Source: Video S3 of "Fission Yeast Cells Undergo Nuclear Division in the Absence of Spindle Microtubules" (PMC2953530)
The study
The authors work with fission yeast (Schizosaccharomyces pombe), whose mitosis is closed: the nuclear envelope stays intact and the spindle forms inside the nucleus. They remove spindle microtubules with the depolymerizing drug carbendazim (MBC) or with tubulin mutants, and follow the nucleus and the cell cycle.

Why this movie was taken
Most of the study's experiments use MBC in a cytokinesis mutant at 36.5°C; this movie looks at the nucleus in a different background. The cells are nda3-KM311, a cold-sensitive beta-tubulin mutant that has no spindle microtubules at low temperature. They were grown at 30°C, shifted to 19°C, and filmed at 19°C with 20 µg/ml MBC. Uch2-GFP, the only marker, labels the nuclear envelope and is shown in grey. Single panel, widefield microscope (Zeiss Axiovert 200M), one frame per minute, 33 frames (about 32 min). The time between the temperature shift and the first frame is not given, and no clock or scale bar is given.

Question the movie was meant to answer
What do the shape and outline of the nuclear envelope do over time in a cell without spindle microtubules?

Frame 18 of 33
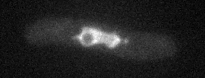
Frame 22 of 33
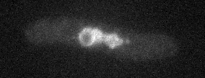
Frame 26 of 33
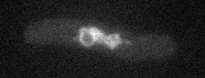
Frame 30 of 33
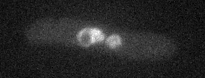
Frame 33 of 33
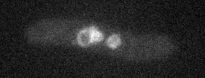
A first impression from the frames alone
The nucleus apparently divides into two unequal bodies without a functional spindle. Seen: the neck narrows from both flanks, reopens, is lost between frames 26 and 27, and a gap persists and widens by frame 33. Known: in closed mitosis spindle elongation normally makes the dumbbell that splits. Inference: late envelope fission may have its own, spindle-independent route. Limits: this is one cell, a thin tube could escape widefield, and residual microtubules are excluded only by the treatment.

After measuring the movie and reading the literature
Yeast nucleus pinches in two without a spindle
In one fission yeast cell treated so that it should have no spindle microtubules, the nucleus pinches into a larger and a smaller body that look separate by the end of the movie, an example of the division the source paper already reports and names nuclear fission.

Fission yeast divides its nucleus inside an intact envelope, and normally an elongating spindle draws it into a dumbbell. This movie shows one nda3-KM311 cell at 19C with MBC. Only the envelope is marked, so tubulin, DNA, sealing and exchange could not be tested here.

The pinching is real in 1 of 1 cells. The neck signal fluctuates until frame 26 (0.81 of the outer-body peak), drops to 0.57 at frame 27 and reaches 0.33 at frame 33. The contact line shrinks from 14 px to 1 px. The outer body has about 30% of the area, and the only nucleolus-like hole stays in the larger one. Two limits matter. At a 40% threshold the nucleus becomes two objects only in the last frame, and the gap is still above cytoplasm. It is no brighter than blur of two edges would give, but that test is marginal in one frame and cannot exclude a thin tube. The earlier narrowing and reopening is no larger in brightness than earlier fluctuations.

Other movies give mixed support. S2, another strain with MBC, ruffles and pinches into unequal lobes but keeps a strand to its end. In S5, 0 of 2 cells divide, and a nucleus lobed at the start looks more compact later. S6 is too dim to score. The DMSO control S1 divides differently: a long dumbbell around a visible spindle, with the bodies carried far apart. With latrunculin A (S7) the count stays at 30-31 objects.

The best explanation is spindle-independent nuclear fission, the title claim of the source paper. Its text reports ruffling then pinching in cdc11-119, 30% of nda3-KM311 cells with two or three nuclear bodies at 19C, and a block by latrunculin A. Figure 3 shows unequal bodies and Figure 7 models one small and one large product. All main figures were opened; none plots this cell. Figure S1, the nda3 experiment, was not available as a file. Video S3 is cited for ruffling only. The commentary PMC2953529 repeats the finding, and searches found no closer independent report.

The cause in this cell is therefore borrowed from the paper's populations, not shown here. A possible extra, that the neck closes without pulling the bodies apart, is weak: the distance rises slightly in the last frames, and the S2 bodies move apart. The observation holds, its reading is plausible and partly supported by this movie, and it is not new.

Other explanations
1. A thin tube still joins the bodies at frame 33 (about 35%). For: gap still 42 grey levels above cytoplasm; the S2 cell keeps a strand to the end. Against: gap no brighter than the blur prediction, a low-power test.
2. Tilt, focus drift or a reversible lobe gives a false gap (about 10%). For: single plane; neck fluctuates before frame 26; an S5 lobe becomes less distinct. Against: loss persists over 7 frames, body areas stay steady, outer body rounds up.
3. Residual microtubules do the splitting (about 5-10%). For: no tubulin marker. Against: cold-sensitive tubulin plus MBC; no long dumbbell as in S1; the paper's tubulin images of MBC-treated cells.
4. The smaller body is a bleb without DNA (about 20%). For: small, no nucleolar hole. Against: Table 1 gives 42% with several envelope masses and 38% with several DNA masses, but in another strain.
Rivals 1 and 4 concern how complete the division is and can coexist with the best explanation.

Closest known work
PMC2953530 (opened; source, nearest): same strain, temperature, process and conclusion. Left as new: only this cell's timing and size ratio. PMC2953529 (opened; commentary): describes the same division without microtubules in MBC and in tubulin mutants. PMC4728079 (opened by keyword only): mitotic envelope expansion by lipin control; membrane supply, not spindle-free fission. PMC1993828 (opened by keyword only): envelope mechanics with microtubules as the force. PMC4813296 (not opened, abstract opening only): envelope expansion needed in closed mitosis.

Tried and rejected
Checks placed the outer body several pixels too low; their neck ratios and the a check blur test are discarded for a check. Segment areas before frame 25 are unstable (the dividing line jumps), so no trend is claimed. In a check the S2 markers landed on the neck in several frames (401-429, 458, 471); only the last frames (ratio 0.76) are used, with the enlarged view of a check. The S6 profile dips from 7-8 to 2 grey levels in the last frame only, with noise 1.6: suggestive, not scored. S7 object counts are by threshold; 3 objects of low solidity rise to 5-6 late, when the paper reports loss of Cut11 from part of the envelope, so they are not read as lobing. No scale bar in this movie, so pixels only.

